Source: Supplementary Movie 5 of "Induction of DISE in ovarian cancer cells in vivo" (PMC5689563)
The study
The authors introduce small RNAs with sequences derived from CD95L into cancer cells, in culture and in mouse xenografts, and test whether they silence a matching fluorescent sensor and whether they affect cell growth and survival.

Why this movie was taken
It is one of four sensor/siRNA combinations. HeyA8 human ovarian cancer cells stably express Venus (green) linked to a short CD95L sequence containing the normal siL3 target site (siL3WT sensor); silencing of the sensor would lower the green signal. Here they were transfected with siL3MUT, an siRNA changed at six positions so that it is not fully complementary to this sensor (10 nM in the matching figure). Single panel, phase contrast (grey) merged with green fluorescence. The printed clock runs from day 0, 0:00 to day 6, 0:00, with frames probably about 6 h apart. Field 0.67 x 0.67 mm; scale bar 100 µm.

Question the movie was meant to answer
Over six days with this siRNA, what happens to the green signal, the cells' shape and how much of the field they cover?

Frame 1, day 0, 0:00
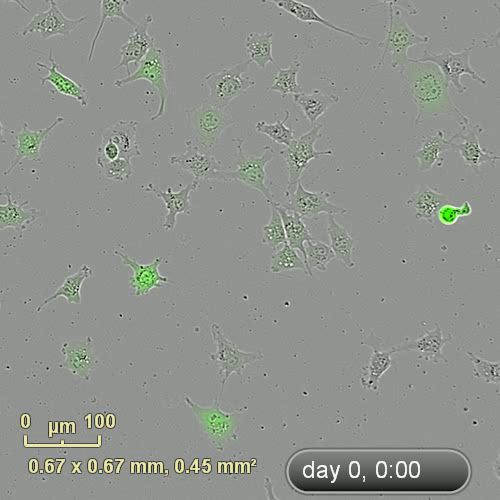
HeyA8 ovarian cancer cells, adherent and migratory, are making Venus from a stably integrated sensor whose transcript carries the normal siL3 target site. In such a system, RISC loaded with a well-matched guide strand cleaves the transcript, and Venus then fades only as existing protein is degraded or diluted by division. siL3MUT, altered at six positions, should pair poorly with this site, so the experiment asks whether the sensor escapes silencing, and whether the siRNA still affects growth or survival. Short seed matches to other mRNAs could in principle do that without touching Venus.

At the start of the clock the culture is sparse: a few dozen cells occupy a small part of the substrate, mostly single or in loose groups, leaving ample room to proliferate. Most are attached and spread, with spindle or star shapes and thin protrusions, as expected of mesenchymal-like, motile cells. Venus already varies widely, from barely detectable to strong, probably reflecting uneven sensor expression; one very large, flat cell is also positive. The brightest cell is rounded, which concentrates its Venus in a thicker body; it may be dividing, poorly attached or dying. This frame is the baseline and cannot yet show any siRNA effect.

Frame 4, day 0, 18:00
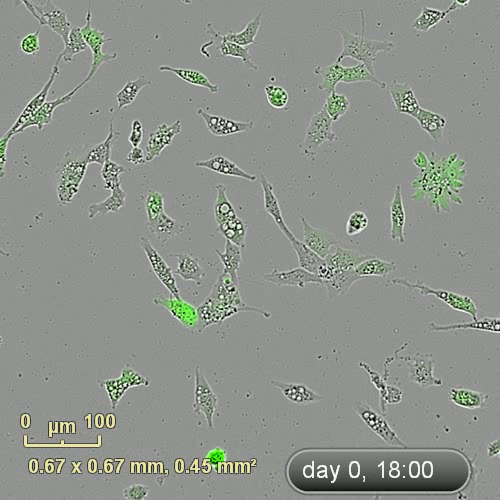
The cells are filling with vacuoles while Venus persists. Clear, round compartments appear in many cells by 6 h, then enlarge and crowd the cytoplasm by 18 h. Dark specks on the bare substrate roughly double at 6 to 12 h and are back to their starting density by 18 h, as transfection complexes would be if they settled and the medium was then changed, the routine for this cell line in related work (PMC5655136). The compartments are therefore probably endosomes or macropinosomes swollen by taking complexes up, though lipid droplets or stress could look similar. The companion movies show the same early vacuolation with siL3 and in the mutated-sensor line, which points to the transfection rather than to the sequence of siL3MUT.

Many cells stretch into long, thin processes by 6 to 12 h, then some shorten and thicken, so the cytoskeleton and adhesions remain active. The substrate stays mostly bare, consistent with a slow start after transfection.

Venus remains visible in many cells, with no general loss. In a companion movie, matched siL3 has already halved the Venus of this same sensor line by 18 h, so stable protein is unlikely to be hiding strong silencing here. The brightest rounded cell from the start has probably respread into the broad, lobed cell nearby. That cell covers nearly four times the area without losing total Venus, so it dims by thinning, which argues against the earlier option that it was dying.

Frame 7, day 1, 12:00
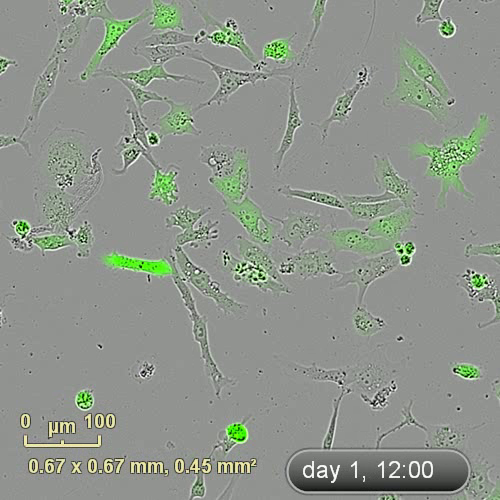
The culture is splitting into cells that recover and cells that die, and the survivors grow brighter in Venus. Many survivors have lost the large clear vacuoles and are now flat and smoother, with visible nuclei, as if swollen endosomes were shrinking or being processed. This makes a temporary uptake response more plausible, though it doesn't identify the compartments. The star-shaped cell that began as the brightest rounded one is an exception: it is crowded with clear compartments, and two smooth, nucleus-like areas suggest it may be binucleate. Coverage rises only from about a quarter of the field to a third, by spreading and some division.

Other cells round up, shrivel or break into clustered, Venus-containing bodies, which looks like apoptosis. Near the sparsest area, two rounded positive cells appear by day 1, 0:00; by 12:00 one has collapsed into a dark remnant without Venus, probably because its membrane ruptured and the protein leaked out. Such a loss reflects death, not silencing. Transfection toxicity or seed-matched off-targets could both cause it.

Venus across the field rises about 2.5-fold, well ahead of coverage, and one intensely positive, elongated cell more than doubles its own Venus without dividing. Synthesis must be outrunning turnover and dilution, which is stronger evidence against marked silencing than persistence alone.

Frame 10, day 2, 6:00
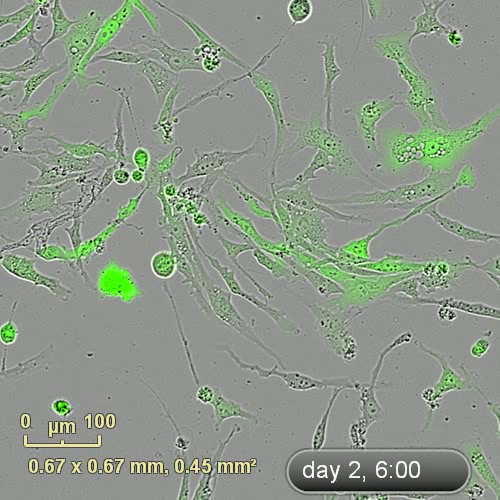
The surviving cells are now expanding faster than others die, and they go on accumulating Venus. Neighbours in the centre of the culture lengthen into overlapping spindles that run side by side, as motile mesenchymal-like cells do when they crowd, while the sparse area remains largely open. Coverage grows from about a third of the field to half and total Venus by about three-quarters, so synthesis more than keeps up with growth, which argues against marked silencing. Partial silencing can't be excluded.

The intensely positive elongated cell shortens, rounds into a lobed body by day 2, 0:00, then respreads as one broad cell by 6:00, holding more Venus than before. This could be a division that failed, or just detachment and reattachment. Large, smooth round cells at 6:00 may be entering mitosis.

Death continues: Venus-containing fragments persist among the spindles. The giant flat cells have drawn in to smaller spread shapes, and wrinkled, Venus-poor material already lying among them is pulled out along their edge, probably dead-cell remnant dragged by migrating neighbours. Recovery from vacuolation is incomplete, since the large cell that began as the brightest rounded one still holds prominent vacuoles.

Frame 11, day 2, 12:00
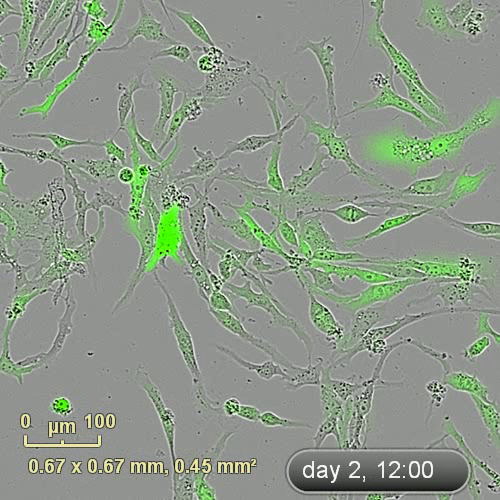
The surviving cells are moving, dividing and gaining ground, with coverage up from about 49% to 56% in 6 h. Right of centre, a spindle-shaped, Venus-positive cell carries two parallel dark bands across its middle, probably chromosomes separating at anaphase, the clearest division so far. The intensely positive cell travels roughly 90 µm and stretches into a tapered body among its neighbours, so it is alive and motile after its rounding. It still looks like one cell, but whether it failed a division remains open.

Several smooth, round cells are gone, and spread spindles occupy those areas. They probably finished mitosis or reattached, though 6 h gaps hide which cells are daughters. A short pair of cells in the lower centre could be recent sisters.

The large vacuolated cell keeps a group of clear compartments beside a visible nucleus, only slightly smaller than before, and keeps its Venus, so its swelling has eased little. The wrinkled remnants beside the left-hand cells have shifted, probably dragged by migrating neighbours, and dead clusters persist elsewhere.

Venus stays moderate in most spindles and strong in a few, with no spreading loss, so marked silencing still looks unlikely.

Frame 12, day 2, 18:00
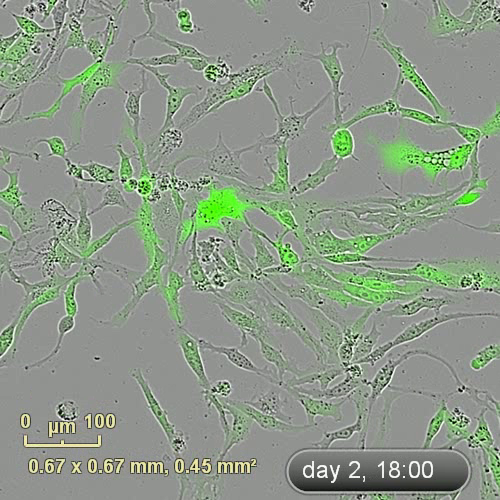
The culture keeps dividing and dying side by side, with survivors gaining ground. Upper right of centre, a spread, moderately positive cell has probably rounded into a smooth oval with a dark central band, suggesting chromosomes at metaphase. The probable anaphase cell right of centre has gone and slim spread cells lie there, though its daughters can't be picked out. Near the top, a tight pair of Venus-positive bodies could be finishing cytokinesis, although two dying fragments could look similar. Spindles fill more of the central and lower substrate, while the lower left stays open.

The rounded positive body at lower left loses its Venus and turns granular, as does a smaller one near the lower centre. Both probably lost membrane integrity, so this is leakage from dying cells rather than silencing.

The large vacuolated cell at right shortens, and its clear compartments line up in a row beside the nucleus, some of them larger than 6 h earlier; fusion or renewed swelling is possible. The intensely positive cell moves on and flattens into a broad polygon. Most living spindles keep their Venus, still arguing against strong silencing.

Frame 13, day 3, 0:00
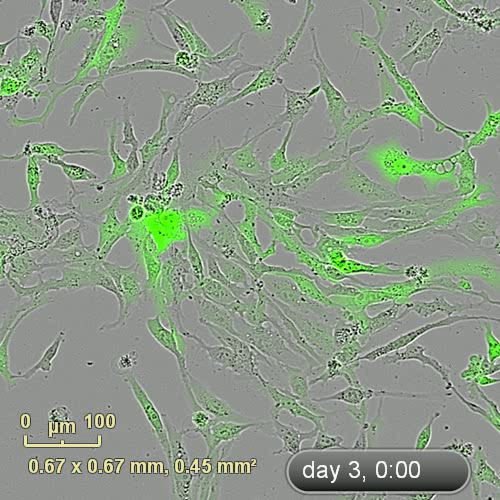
The survivors are closing the gaps in the centre, by dividing and by spreading. The probable metaphase cell at upper right has gone, and flat, moderately Venus-positive cells lie around its former place, which fits completed mitosis, though its daughters can't be picked out. Near the top, two slim cells side by side may be respread sisters of the tight pair, making cytokinesis more likely than fragmentation. The lower left remains open.

The intensely positive cell crawls roughly 80 µm left to the dead-cell cluster and stays compact and bright, apparently one cell. The granular remnants it leaves behind have largely dispersed as living cells occupy their place.

The vacuolated cell draws its clear compartments into one arm while its Venus-rich body rounds out, so it is surviving without resolving the swelling. At lower right, an oval cell's place now holds clustered, Venus-positive lobes, probably apoptotic blebbing. Many flat central cells look dim, but moderate Venus persists widely, so no culture-wide silencing is evident.

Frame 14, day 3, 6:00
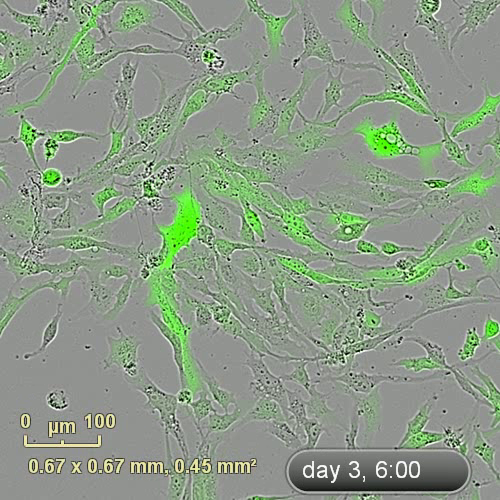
The surviving cells keep dividing and rearranging, with only a small gain in coverage. Right of centre, where an elongated positive cell lay, two short Venus-positive cells now sit end to end with their processes pointing apart. They are probably new sisters, each inheriting Venus, although two retracted neighbours could look alike.

The vacuolated cell gathers its body into a compact mass, and a large clear compartment now lies there beside the row in its arm, whose far end has flattened into a thin sheet. Its swelling is being redistributed, not resolved, yet the cell stays attached and strongly positive.

The intensely positive cell elongates, meeting a moderately bright neighbour that has probably stretched downward. At left, a smooth, positive sphere has appeared, either entering mitosis or detaching. The lobed cluster at lower right has compacted, supporting apoptosis.

Venus persists in bright and dim cells alike, so strong sensor silencing remains unlikely. The lower left stays largely open.

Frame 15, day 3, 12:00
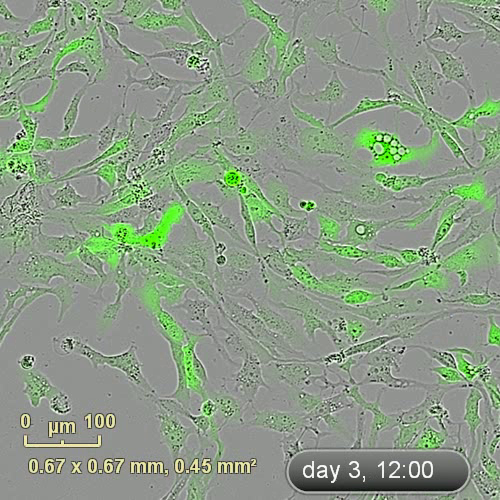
The survivors keep migrating and gradually occupying space while scattered cells die, and Venus stays on. The intensely positive cell, elongated at 6:00, now forms a bent bright body joined to a granular lobe and a thin sheet on its left. It has probably swung that way and spread, with dead-cell debris lying on or inside it, though a late division or an overlapping neighbour could look the same.

The vacuolated cell has gathered about eight large clear compartments in its body, and the row in its arm is gone. The compartments have probably moved inward along the cytoskeleton, so the swelling persists but the cell survives.

Near the centre, a positive cell has rounded up with coarse dark granules and a small body beside it, which suggests early apoptosis more than mitosis. Other small rounded fragments nearby, some still carrying Venus, support continuing death.

At lower left, a small spread cell now occupies formerly bare substrate, probably by migration. Moderate Venus in most spread cells still argues against strong silencing.

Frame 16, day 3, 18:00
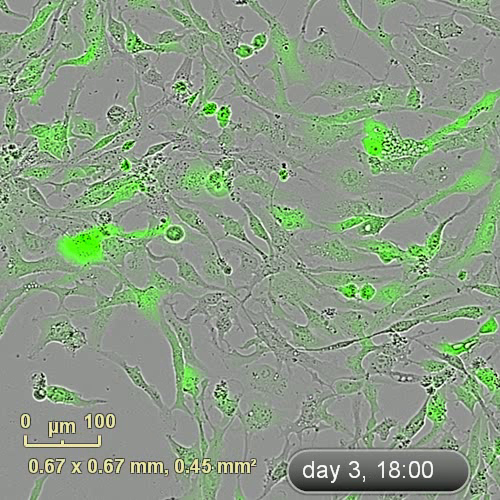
Some survivors appear to divide while others condense, and Venus persists. Three places now hold close pairs of compact, Venus-positive bodies: near the top, upper left of centre, and right of centre. The last pair sits where a single positive oval cell lay, making it the best candidate for new sisters. The upper-left pair is coarsely granular and lies beside other shrunken bright bodies, so it could equally be apoptotic. A smooth sphere beside the intensely positive cell's tail shows no chromosome band, so it may be entering mitosis or detaching.

The intensely positive cell moves its bright body into the area of the thin sheet and trails a narrow tail. That supports the sheet having been its own leading lamella, rather than a neighbour or daughter.

The vacuolated cell's few large compartments give way to a foam of many small ones, perhaps by fission, while adjoining cytoplasm stays strongly positive. Near the centre, a rounded granular cell, probably the suspected apoptotic one, is dimmer but not fragmented, leaving its fate open. Spread cells still keep moderate Venus, and the lower left stays sparse.

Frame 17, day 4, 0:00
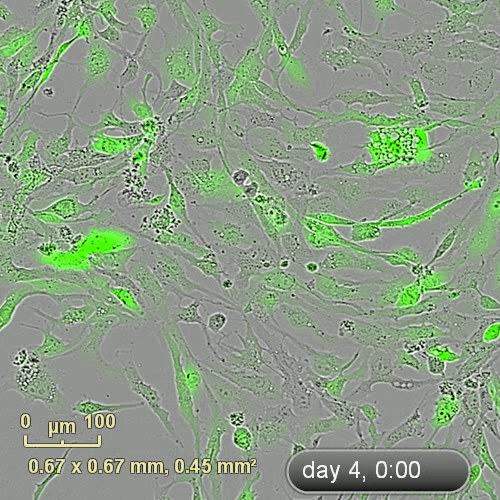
The survivors continue to divide and spread, but the fates of the rounded cells now diverge. The tight pairs near the top and upper left of centre are gone, and broad, moderately Venus-positive cells lie close by. This fits sisters respreading after mitosis, though 6 h gaps leave their identity unproven. The smooth sphere beside the intensely positive cell's tail has also gone; a cluster of granular blebs with some Venus now lies close to its place, which suggests it died by apoptosis, although older debris nearby could have gathered there. Near the centre, dark rounded bodies without Venus may be remnants of the dimming granular cell, lost to leakage rather than silencing.

The intensely positive cell pulls in its tail and spreads into a broad, two-lobed body beside debris. The vacuolated cell withdraws its long arm and becomes compact, its cytoplasm crowded with clear compartments between strong Venus; its swelling persists.

Central gaps narrow further while the lower left stays sparse. Venus in spread survivors four days on implies continued synthesis, arguing against strong silencing.

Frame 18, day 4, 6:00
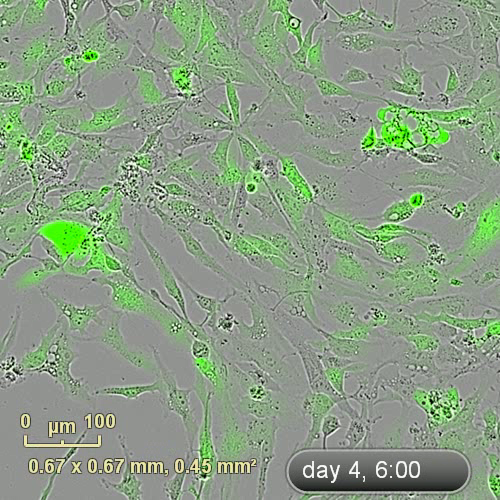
The survivors are in rapid motion, and coverage gains little while death continues. The intensely positive cell pulls in its second lobe and becomes a smooth-edged fan with debris along its rear side. That looks like a broad lamella pulling a contracting tail, so it is still one motile cell.

The vacuolated cell's foam of small compartments gives way to fewer, larger ones, probably through fusion, while its Venus-rich cytoplasm bulges into rounded lobes. The lobes could be early blebs, though Venus retention suggests its membrane is still largely intact. The bright, wedge-shaped piece alongside resembles a shrunken body that lay roughly 65 µm away 6 h earlier, so it is probably another dying cell rather than a part shed by this one. At lower right, another strongly positive cell turns more bubbly and granular, so vacuolation or death is not confined to the first.

The smooth, round cell below the centre is replaced by a granular cluster, suggesting apoptosis rather than mitosis. Dead material near the intensely positive cell regroups, with little Venus left in it. Spread cells keep moderate Venus, so there is still no sign of strong silencing.

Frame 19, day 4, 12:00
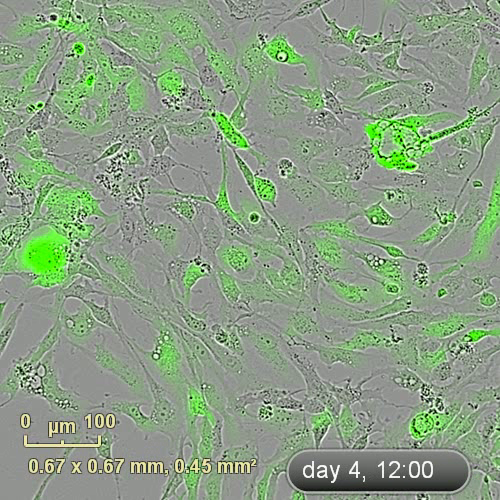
The survivors remain highly motile, keep making Venus and start gaining ground again, with coverage rising from about 79% to 85%. The intensely positive cell crawls roughly 35 µm and changes from a fan into a broad, rounded body with a thin margin on several sides. It has probably lost its single leading edge and is spreading in several directions, with debris still along its rear.

The vacuolated cell pulls its lobes into one compact, strongly positive mass and extends a long, narrow arm toward upper right. This makes early blebbing less likely: renewed protrusion implies a working cytoskeleton, although clear compartments still distort its body. Other spread cells, below the centre and right of centre, now show clusters of clear compartments, so late vacuolation is not unique to it.

At lower right, the bubbly cell has probably contracted into a rounded, positive body beside dark, Venus-poor debris, which favours death but doesn't prove it. Moderate Venus in most spread cells still argues against strong silencing, and the lower left remains sparse.

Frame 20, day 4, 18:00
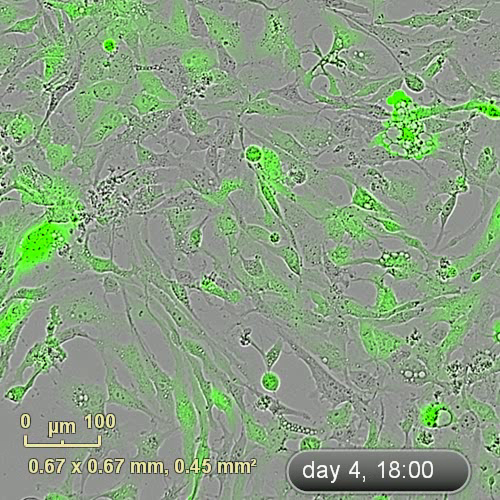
The survivors keep rearranging without clearly gaining ground: aligned spindles run together below the centre, but bare substrate opens beside them as cells retract or move off. At lower left, a granular spread cell has apparently drawn into a thin, branched, Venus-positive form, either detaching under stress or beginning to die. The intensely positive cell changes from a rounded body into a tapered one, probably re-establishing a front-rear axis, and small clear compartments now lie along its debris-facing edge.

The vacuolated cell's arm has thickened and carries strong Venus to its far end, while foam crowds its body and a smooth lobe bulges from it. Cytoplasm is probably moving into the arm, though the lobe could be a bleb. The rounded cell at lower right now has a Venus crescent around one large clear compartment, likely fused vacuoles; retained Venus weakens my reading of death.

A new smooth, positive sphere in the lower centre may be mitotic or detaching. Widespread moderate Venus still argues against strong silencing.

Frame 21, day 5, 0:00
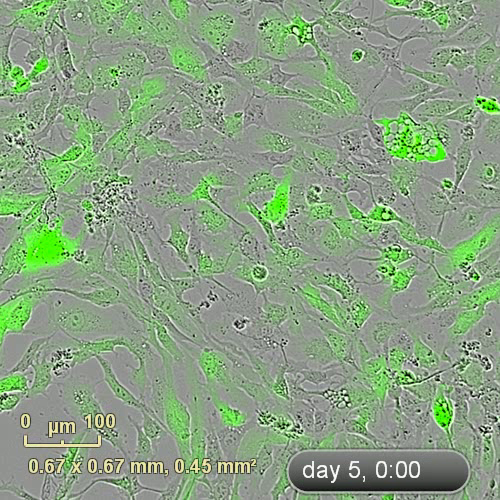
The survivors recover some ground, while the cells under stress go different ways. Spread cells and processes now cover much of the bare substrate left below the centre and at right, probably by migration plus some division.

At lower right, the cell with one large clear compartment seems to have respread as a strongly positive spindle with thin processes. If so, it is alive, my earlier reading of death was wrong, and its compartment shrank or emptied. The vacuolated cell loses its arm and smooth lobe, and foam fills its compact, Venus-rich body. A bright, granular piece remains where the arm ended, either severed from it or a separate cell all along.

At lower left, a dark granular cluster with little Venus replaces the branched cell, favouring death with leakage. The lower-centre sphere has gone without a clear sister pair, so mitosis is unproven. The intensely positive cell hardly moves but becomes angular.

Moderate Venus persists widely, so strong silencing remains unlikely.

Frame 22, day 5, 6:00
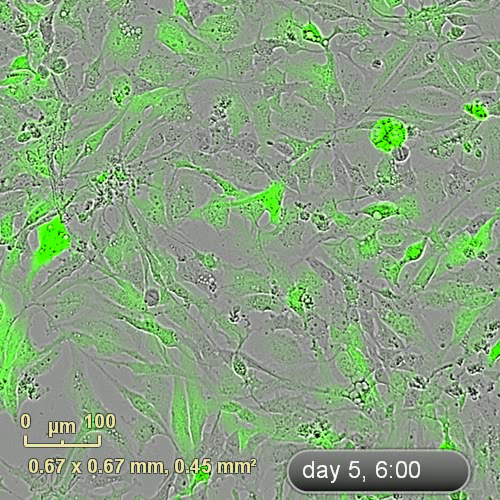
Cells are still dividing on day 5, while the vacuolated cell draws in and rounds up. Its foamy, irregular body becomes a Venus-rich sphere nearly 50 µm across. It has probably lost most of its adhesion, as in detachment or early death; mitotic rounding is less likely in so distorted a cell. Retained Venus implies its membrane still holds. The small round, Venus-poor cell touching it carries two parallel dark bands, probably chromosomes separating at anaphase. A second dim, smooth sphere, to the lower right of the intensely positive cell, has a single dark band and is probably in metaphase. Both are weak in Venus, so dim cells also proliferate.

The granular piece beyond the vacuolated cell's former arm persists and looks more broken up. The intensely positive cell narrows into a kite with a tail pointing away from the debris, and small ring-like inclusions lie within it, perhaps vacuoles or engulfed material.

Positive cells spread along the left edge into bare substrate, but a gap opens near the centre, so net coverage changes little. Moderate Venus persists in most spread cells, still arguing against strong silencing.

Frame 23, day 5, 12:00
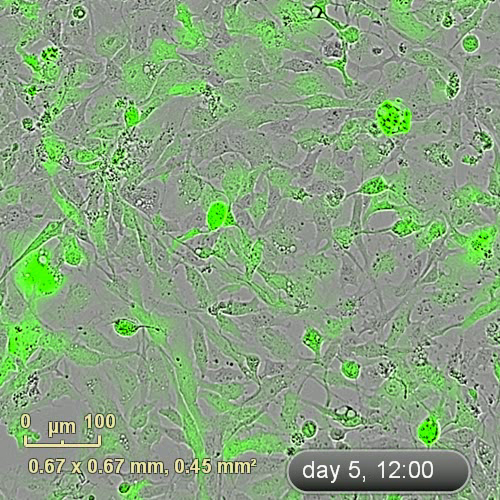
The survivors close more gaps, while many cells round up or contract. Positive cells and processes now cross the bare patch near the centre, and cells spread further into the lower left, probably by migration plus some division. A very bright smooth oval sits left of centre, probably the angular cell that was just to its right, and several other compact, Venus-rich cells appear at right and below the centre. Some may be entering mitosis, but a few are granular or trail thin retraction fibres, suggesting detachment or stress.

The intensely positive cell crawls roughly 45 µm and spreads into a broad body, with clear compartments and granules now crowding its debris-facing side. Vacuolation or engulfed debris could explain them. The vacuolated cell stays compact and strongly positive, but its compartments look coarser, suggesting fusion; retained Venus still argues against membrane rupture.

The probable anaphase and metaphase cells have both gone, without identifiable daughters. Moderate Venus persists in most spread cells, so strong silencing remains unlikely.

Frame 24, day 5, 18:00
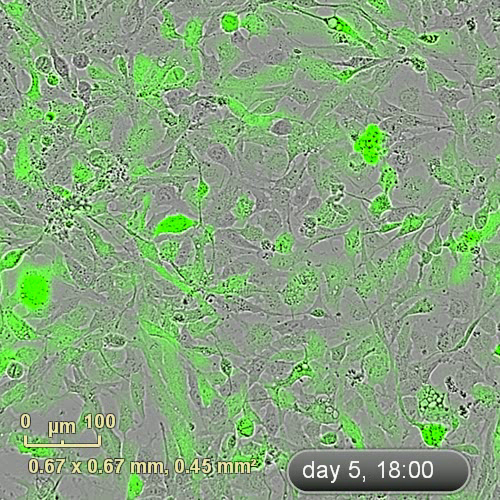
The survivors, now covering most of the field, show renewed signs of mitosis while several contracted cells spread again. A smooth oval at upper left and a rounded cell near the left edge each have a dark central band, probably metaphase chromosomes, so at least some cells still seem to cycle on day 5. The very bright oval left of centre has probably become the tapered single cell about 55 µm to its left, so its rounding looks like detachment and respreading rather than division.

The vacuolated cell turns from a sphere into a lobed body, with finer dark inclusions replacing its coarse compartments. Blebbing or renewed spreading could explain this; its strong Venus argues against rupture. Nearer the lower right, a moderately positive cell is packed with large clear compartments, so swelling still arises late. The intensely positive cell compacts, and its clear compartments are no longer evident.

Dead material is drawn out into two clusters, probably by migrating cells. Moderate Venus persists widely, still opposing strong silencing, while the lower left keeps bare patches.

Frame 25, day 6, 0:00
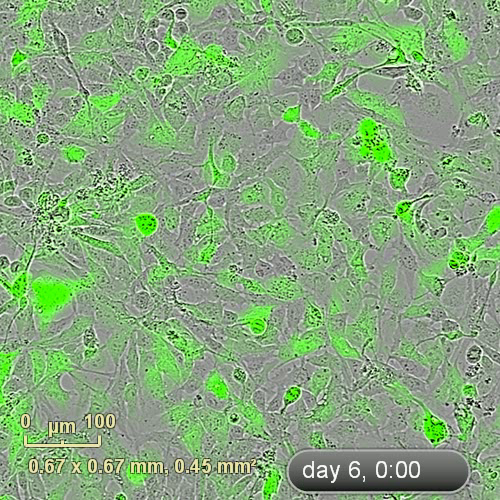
The survivors end the six days as an almost continuous layer that makes more Venus than at any earlier time, while stressed cells keep dying among them. The vacuolated cell has split into bright lobes around dark granular material, which now favours apoptotic blebbing, though its lobes still hold Venus. The very bright tapered cell has apparently rounded again into a granular body, so its respreading didn't last.

The intensely positive cell spreads into a triangle with a granular arm, still attached and active. Both probable metaphase cells have gone, with daughters unidentified; a close pair of small round cells above the intensely positive cell could be recent sisters. Spread cells fill more of the lower left, although a smooth patch at upper right is either bare or covered by a very thin cell.

Coverage has gone from about a fifth of the field to about 95%, while total Venus has risen roughly twentyfold, so the average covered area is four to five times brighter than at the start. That requires continued synthesis, as expected if siL3MUT pairs poorly with the sensor. In the companion movies, matched siL3 nearly abolishes Venus in this sensor line and leaves the field sparse, whereas siL3MUT removes Venus from its own mutated sensor while those cells also grow to near confluence. So siL3MUT works on a matched target and is not strongly growth-inhibiting. Partial silencing and the cause of the scattered deaths remain unresolved.

